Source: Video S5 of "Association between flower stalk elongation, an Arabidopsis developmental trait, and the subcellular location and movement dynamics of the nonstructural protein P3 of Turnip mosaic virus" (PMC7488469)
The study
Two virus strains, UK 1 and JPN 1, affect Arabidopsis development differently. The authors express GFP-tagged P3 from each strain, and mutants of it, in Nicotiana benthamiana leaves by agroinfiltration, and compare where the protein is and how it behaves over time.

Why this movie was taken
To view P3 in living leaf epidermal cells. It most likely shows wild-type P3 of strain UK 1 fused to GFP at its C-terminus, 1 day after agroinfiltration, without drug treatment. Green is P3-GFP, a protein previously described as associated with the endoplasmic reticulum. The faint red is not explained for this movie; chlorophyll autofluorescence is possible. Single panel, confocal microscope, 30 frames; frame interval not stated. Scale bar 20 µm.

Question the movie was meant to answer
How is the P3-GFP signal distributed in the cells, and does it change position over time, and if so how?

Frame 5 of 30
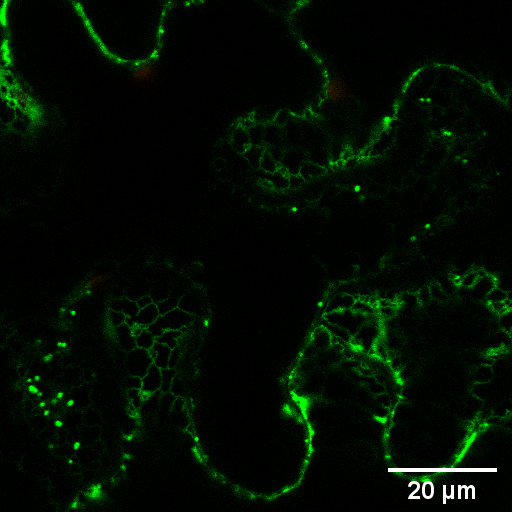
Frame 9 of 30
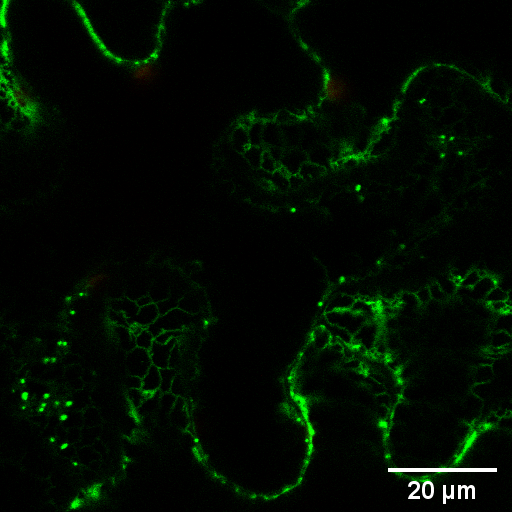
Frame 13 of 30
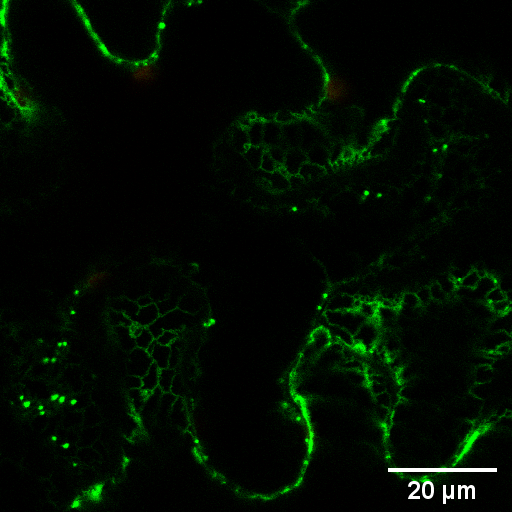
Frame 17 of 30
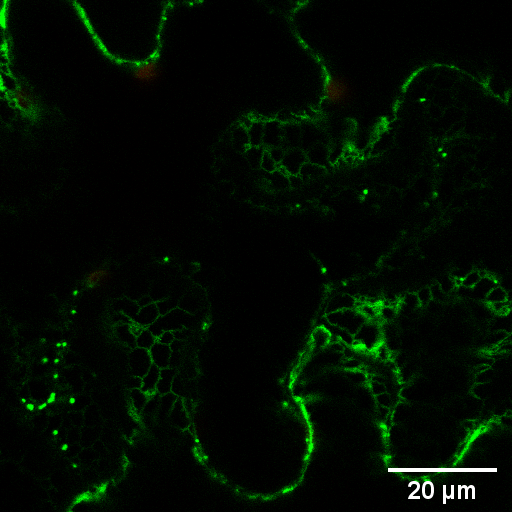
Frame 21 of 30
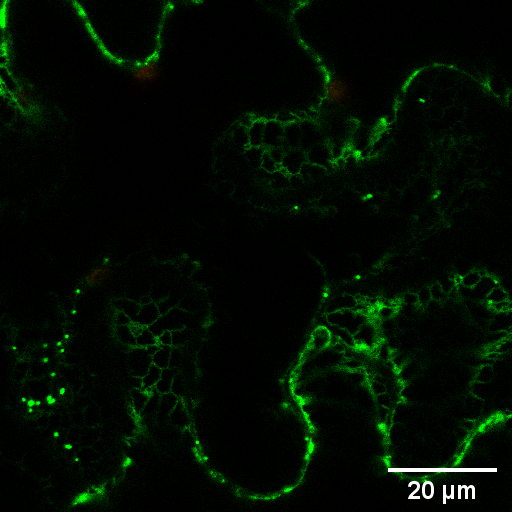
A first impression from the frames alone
A strand junction acts as a reusable stop and rerouting point for P3 bodies. Seen: a body arriving by the shared strand parks here at about frames 11-14, then leaves back out along that strand. A different body comes down the second thin strand at 15-19 and parks within roughly 0.5 µm of the same place, staying to frame 30. Another resident sat about 2 µm away from about frame 3 until it slid down the margin at 13-15. The parked signal looks two-lobed at about 21-25 and is two resolved bodies at 30. The notes describe each stop but not that successive bodies reuse one position. Inference: the site may be an actin junction, an ER three-way junction or ER exit site, or an ER-plasma membrane contact where bodies are caught and can change track. Known from other work: plant Golgi bodies move in stop-and-go fashion and associate with ER. A bend where local flow stalls would also collect bodies.

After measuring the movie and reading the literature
Two P3 dots stop at one strand junction
In one leaf cell, two moving dots of a viral protein came in along different strands and parked within about 0.3 µm of each other, but only two arrivals were seen, neither left by a new strand, and dots in this movie do not reuse stopping places clearly more than chance predicts.

Tests first: the claim of a reusable stop and rerouting point needs stops to be reused more than chance, bodies to change track there, and markers for actin or ER contacts. The first came out negative in this movie, the second was seen in 0 of 2 bodies, and the third cannot be done with these files.

P3, a Turnip mosaic virus protein, forms bright bodies that travel along the endoplasmic reticulum of leaf cells. At one cell corner, two of two bodies seen to arrive stopped. Body A came along the shared strand, sat there in frames 11-14 and went back the way it came. Body B came down another strand and sat from frame 20 to the end. Their resting places differ by 0.14 µm, or about 0.27 µm if A's arrival frame is left out. A resident 1.9 µm away slid down the margin in frames 13-15. Two spots are resolved at frame 30. How the second came is not shown: the summed signal peaked at frames 24-25, then fell almost to the level of B alone. Drift and repeated frames are excluded.

The meaning is uncertain. Strands and margin merge at this corner, so bodies on either strand must cross the same micrometre. Across 36 mobile tracks, stops by different bodies coincided within 0.5 µm 11 times against 8.1 expected at random (p=0.22). A second movie, probably strain JPN 1, gave 4 against 1.1 (p=0.03, uncorrected). Planted traps ruling 30% of stops were found only 5% of the time, so one special corner remains possible. Reversal at a stop is common here, 7 of 18 against 3 of 24 in the other movie, though crowding inflates such counts.

Queueing behind the resident could fit A but not B. Loss of focus occurs elsewhere on the strand but cannot account for B's long stay.

The paper reports particles oscillating at one ER location or moving fast, halted by latrunculin B, and aligned with actin. Fig. S3 shows a moving particle coming to stay near another. Runs, pauses and turnarounds on actin are known for host organelles. What is left as new is two bodies stopping in turn at one corner.

I take it as ordinary stop-and-go traffic where tracks merge (about 70%, inferred); a real capture site is about 10-12%. Longer recordings with actin and ER contact markers would decide.

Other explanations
1. Local capture site (ER node, exit site or ER-plasma membrane contact), about 12%. For: A and B coincide within 0.14-0.27 µm; B stays 11 frames. In s018, probably latrunculin, bright bodies sit on ER tubules and nodes by eye. Against: no marker; no excess reuse in this movie.
2. Chance within a short shared segment, about 12%. For: two arrivals only, corner chosen after viewing. My rough figure of one in ten for stopping within 0.5 µm on a 10 µm margin is an estimate, not a measurement. Against: none passed without stopping.
3. Queueing, about 3%. A stopped 1.9 µm behind R and left soon after R moved (13-15). Does not fit B, which had no R ahead.
4. Focus, about 3%. Bodies on the shared strand do vanish at a bend near (378-383,258-262) at frames 9-10, 12-13 and 20-21, so movement in depth is real. It cannot explain B staying bright for 11 frames, but could explain the second lobe.

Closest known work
Nearest opened: PMC7488469 (source; passages): same protein and movement, oscillation at one ER location, actin dependence. Left as new: two different bodies in turn stopping at one corner, n=2.
PMC13680970 (opened, passages): organelle runs and pauses in N. benthamiana leaf epidermis, myosin dependent. Differs: host organelles; no map of pause positions in the passages read.
PMC7322076 (opened, passages): capture and release of ER exit sites by Golgi stacks in Arabidopsis; summarises the stop-and-go model of Nebenführ 1999, which I saw only as cited. Differs: cargo.
PMC5853478 (opened, passages): Golgi bodies tethered to ER, moving on actin. Differs: no repeated stop site in passages read.
PMC3953408 (opened, passages): mitochondria turn round on circular actin bundles in root hairs. Differs: cell, cargo.
PMC8514473, PMC4033215, PMC3656112: search abstracts only.

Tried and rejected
Drift and repeated frames as causes: rejected. Latrunculin movie s018: the detector picked up ER texture and the search window wandered, so its numbers are not used. Two-spot fits as proof of a second arrival: reduced to 'two spots at frame 30', because moving single bodies also improved and summed signal did not stay raised. Pooled reuse test: no excess in the main movie, weak excess in s017, low power for partial traps. s016 (22 tracks) and s019 (35 tracks) had none over 3 µm.

